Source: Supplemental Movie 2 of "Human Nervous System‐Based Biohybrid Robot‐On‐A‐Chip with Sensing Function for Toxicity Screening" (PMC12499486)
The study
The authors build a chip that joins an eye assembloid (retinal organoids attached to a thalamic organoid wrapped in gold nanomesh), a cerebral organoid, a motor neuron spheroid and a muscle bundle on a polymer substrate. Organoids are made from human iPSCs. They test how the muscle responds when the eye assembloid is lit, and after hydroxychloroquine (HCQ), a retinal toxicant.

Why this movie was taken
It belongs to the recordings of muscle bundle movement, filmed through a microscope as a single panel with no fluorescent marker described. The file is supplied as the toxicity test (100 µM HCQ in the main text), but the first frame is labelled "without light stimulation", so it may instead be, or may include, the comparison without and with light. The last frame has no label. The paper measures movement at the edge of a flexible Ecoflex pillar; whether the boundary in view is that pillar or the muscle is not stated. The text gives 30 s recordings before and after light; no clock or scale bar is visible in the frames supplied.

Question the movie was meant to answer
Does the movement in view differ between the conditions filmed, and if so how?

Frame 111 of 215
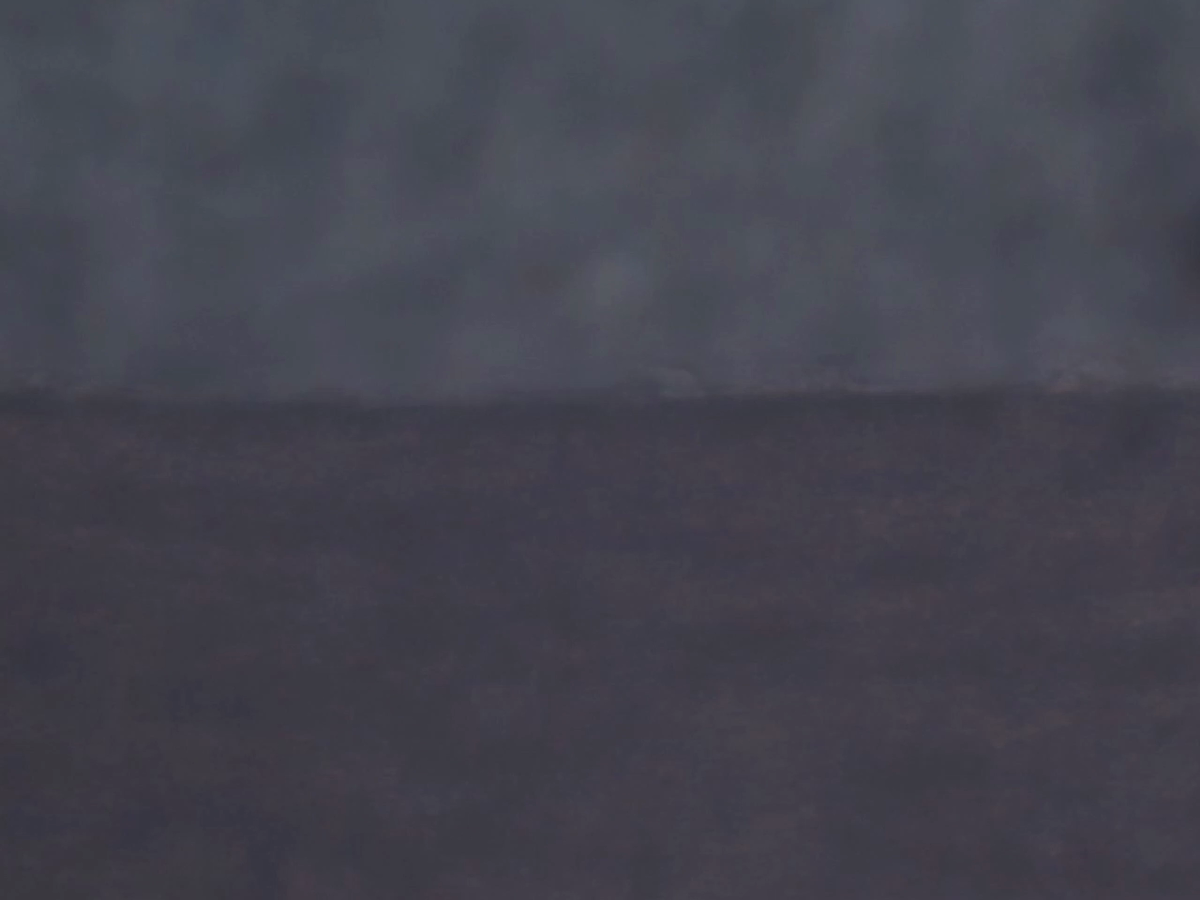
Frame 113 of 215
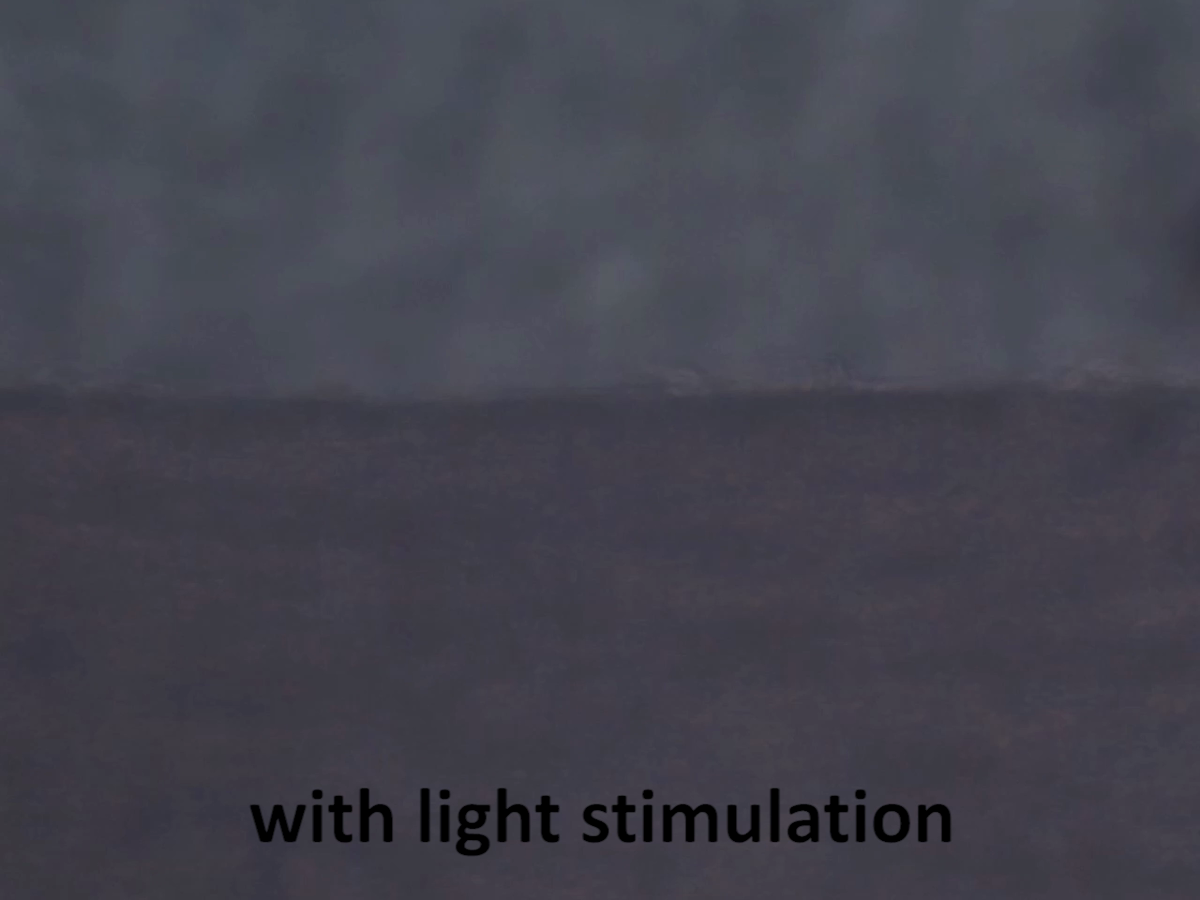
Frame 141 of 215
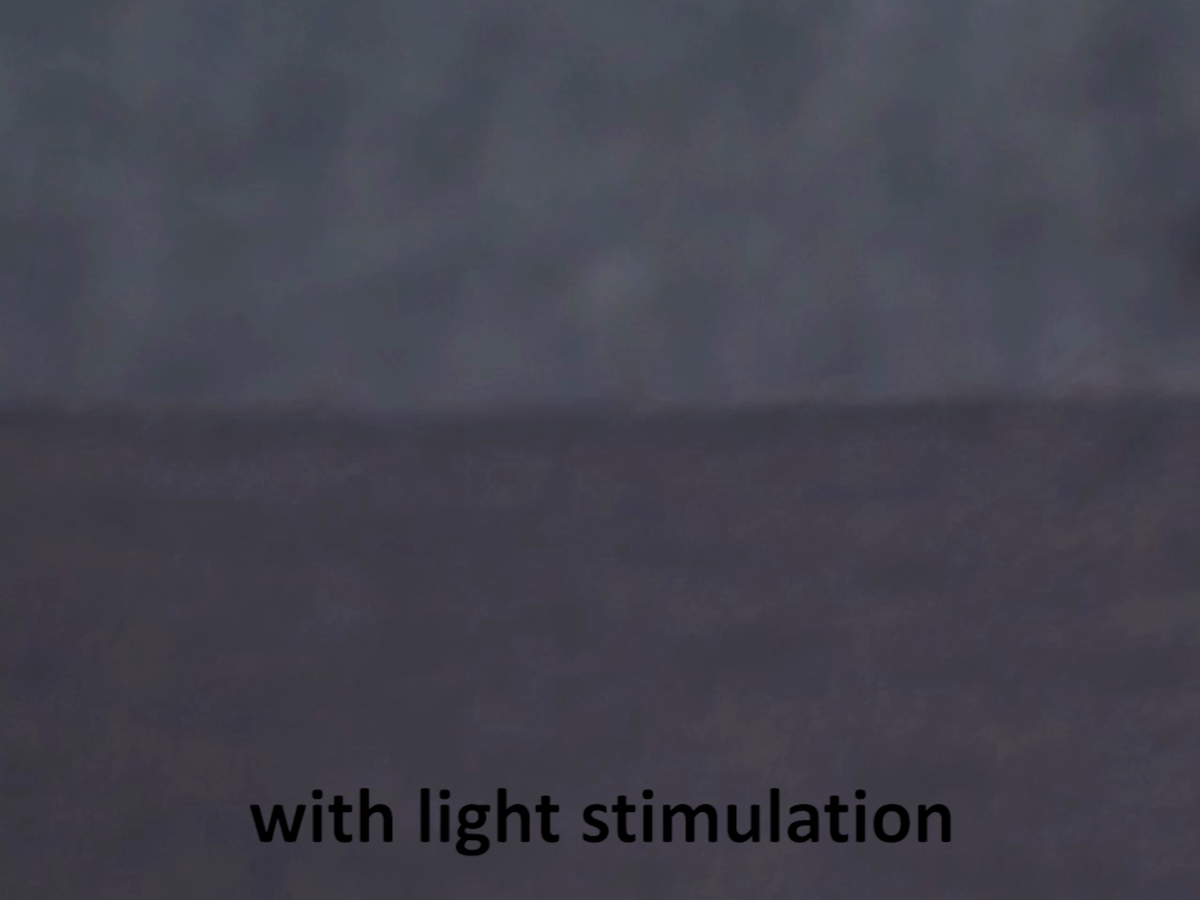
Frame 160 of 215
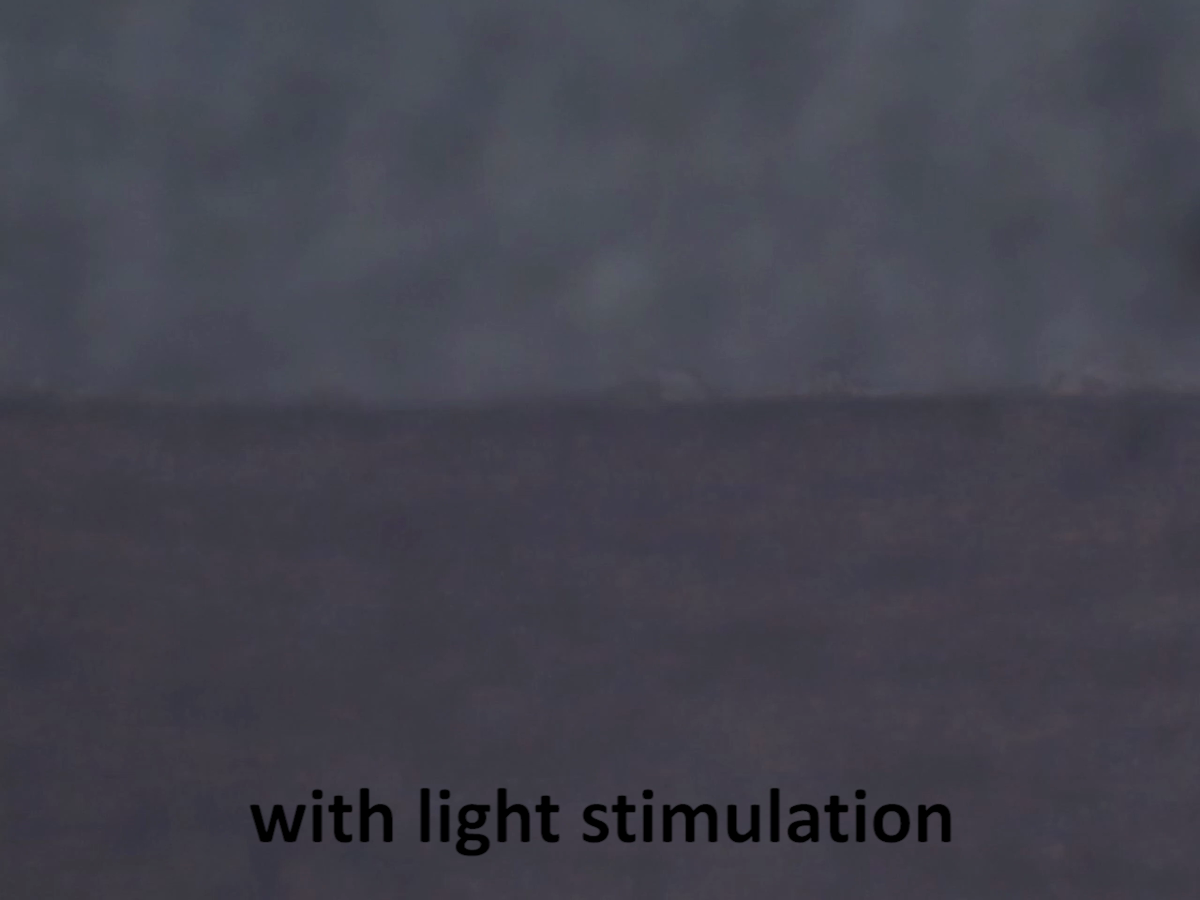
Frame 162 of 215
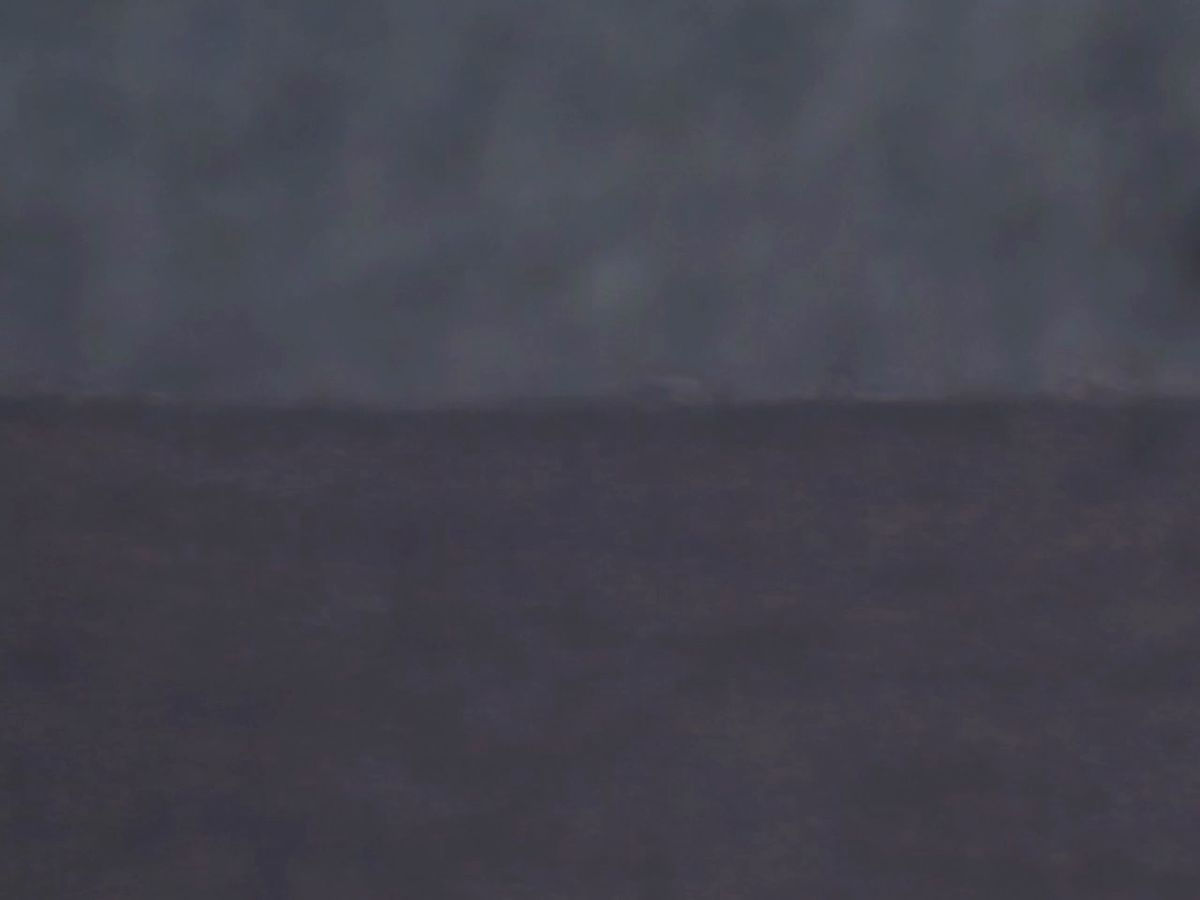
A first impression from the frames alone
A second kind of movement, brief lengthwise jerks in one direction, predominates in the lit recording. Frames, as followed in the notes: ten jerks occur from 111 to the end (121, 124, 134, 141, 168, 174-176, 183, 195-198, 211, 215) and none in 1-103. The projections always jump toward the same end, and most recover within one to a few frames. Side-to-side swings are present in both conditions and overlap in size. Established: motor neuron acetylcholine release makes myotubes shorten along their axis. Inference: light may add synchronous axial twitches instead of enlarging the ongoing lateral motion, so a scalar edge-displacement readout would blur the most informative difference. One recording per condition and possible tugging of the support leave this unproven.

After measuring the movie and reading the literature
Lit muscle jerks are slanted, probably ordinary twitches
In one lit clip a loose projection on the muscle edge jumps ten times and never does so in the unlit clip, but the muscle under it moves a third as far and mostly sideways, probably in the brief contractions that the paper already plots.

A strip of engineered muscle is filmed without light, then with light. The first reader saw lengthwise jerks of its edge projections only in the lit part and suggested that light adds a second, axial kind of twitch. What cannot be tested comes first: there is one clip per condition, no sham light, no muscle-free chip and no blocker, so neither cause nor light dependence can be shown.

The jumps are real. With repeats removed and a tracker that recovers injected shifts, the middle projection jumps left in 12 of 69 lit frames, making the ten listed events, and in 0 of 67 unlit frames.

The description needs narrowing. The strip itself moves a median 6 px lengthwise and 9 px sideways, with the sideways part larger in 8 of 12 frames. The 22 px jump belongs to one loose projection that flips once the strip passes about 4 px left of the reference, in 12 of 13 frames; the unlit strip rests too far right to reach it. On the strip alone, leftward excursions are 10 of 69 lit against 0 of 67 unlit around each clip's median, but 7 against 2 after removing drift (p about 0.10). The unlit clip has rightward lengthwise shifts at 9, 24 and 40. Sideways motion rises under light as well. One leftward jerk at 105 precedes the blue change at 111, in a piece that seems spliced.

Movie 1 repeats the pattern: brief one-way jerks in 7 of 34 lit frames and 0 of 32 HCQ frames, lengthwise and sideways together, with the substrate moving almost as far. Fluid particles mostly do not share the lengthwise jump, though few could be matched and they do slow sideways. Camera shake is unlikely; a tugged chip or support remains possible.

My reading (inferred, about 55%) is ordinary contraction pulling the soft support obliquely. Such brief spikes under light are already plotted in Fig 6F,H and given as a 4.04-fold increase. A scalar readout thus still shows brief events, so the worry that it hides them is weak.

Light-evoked contraction over spontaneous contraction is known: 48 of 88 strips in PMC7064368, with a muscle-only light control. Only the direction of the jerks is left as new, and it rests on single clips. Repeated lit and sham trials with both ends in view would test it.

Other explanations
1. Chip, holder or substrate tugged rather than muscle contracting: about 30%. For: near-rigid strip in this movie; substrate and strip nearly together in Movie 1. Against: graded displacement, flat HCQ clip. Untested without a muscle-free chip.

2. Camera or whole-image shake: about 5%. Against: main-movie background moves under 1.3 px, though it is blurred and may be fixed in the optics. In Movie 1 fluid particles have median axial steps -3 px at onset, -2 at recovery, -2 otherwise, against -5, +5 and 0 for the substrate. The test is small (13 matches in 5 onset steps, 8 in 4 recovery steps), and particles do slow sideways at onset (10 v 18 px), more than the substrate moved (-3 px).

3. A separate light-added axial twitch with unchanged lateral motion (the reader's inference): about 10%. For: axial spread rises in one of two analyses. Against: sideways exceeds axial in 8 of 12 jerk frames, lateral SD also rises, unlit axial shifts exist.

4. Rest-position and hook artefact: explains the size and all-or-none look (12 of 13 frames past the limit); a contributor in any case. As the whole explanation it is not excluded, since the detrended body contrast is p about 0.10.

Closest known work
PMC7064368 (passages opened), nearest in principle: motor neurons made light-sensitive, on pillar-anchored muscle strips; 48 of 88 strips had both spontaneous and evoked contractions, 19 of 88 evoked only, 21 of 88 unchanged. Evoked contractions differed from spontaneous ones by higher rate, and light did nothing to muscle-only controls. Same: light-evoked on top of spontaneous motion. Different: mouse cells, direct optogenetics, scalar pillar force, and it has the control this movie lacks.
PMC12499486 (source; opened): same preparation and contrast, scalar force.
PMC10811491 (passages opened): same platform without the eye; displacement 4.41 times larger after glutamate.
PMC7190368 (passages opened): spinal cord-muscle strip; baseline contractions become more regular with glutamate and nearly stop with DNQX/APV.
Left as new: only the direction and slant of the jerks, from one clip per condition.

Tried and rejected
Background as image-shake control: still, but too blurred to exclude chip motion. First track saturated at its search limits; redone wider. Shortening inside the view: differences too small. Focus change: edge sharpness 0.83 at events v 0.88 otherwise, too small for the jumps. Apparent unlit approach of right and middle projections (8 frames): the right projection's match drops to about 0.91 and it changes shape, so not counted. Block permutation of body excursions: significant around the clip median, not after drift removal. First particle test was hand-read; the grouped repeat is weaker but agrees on the axial part.

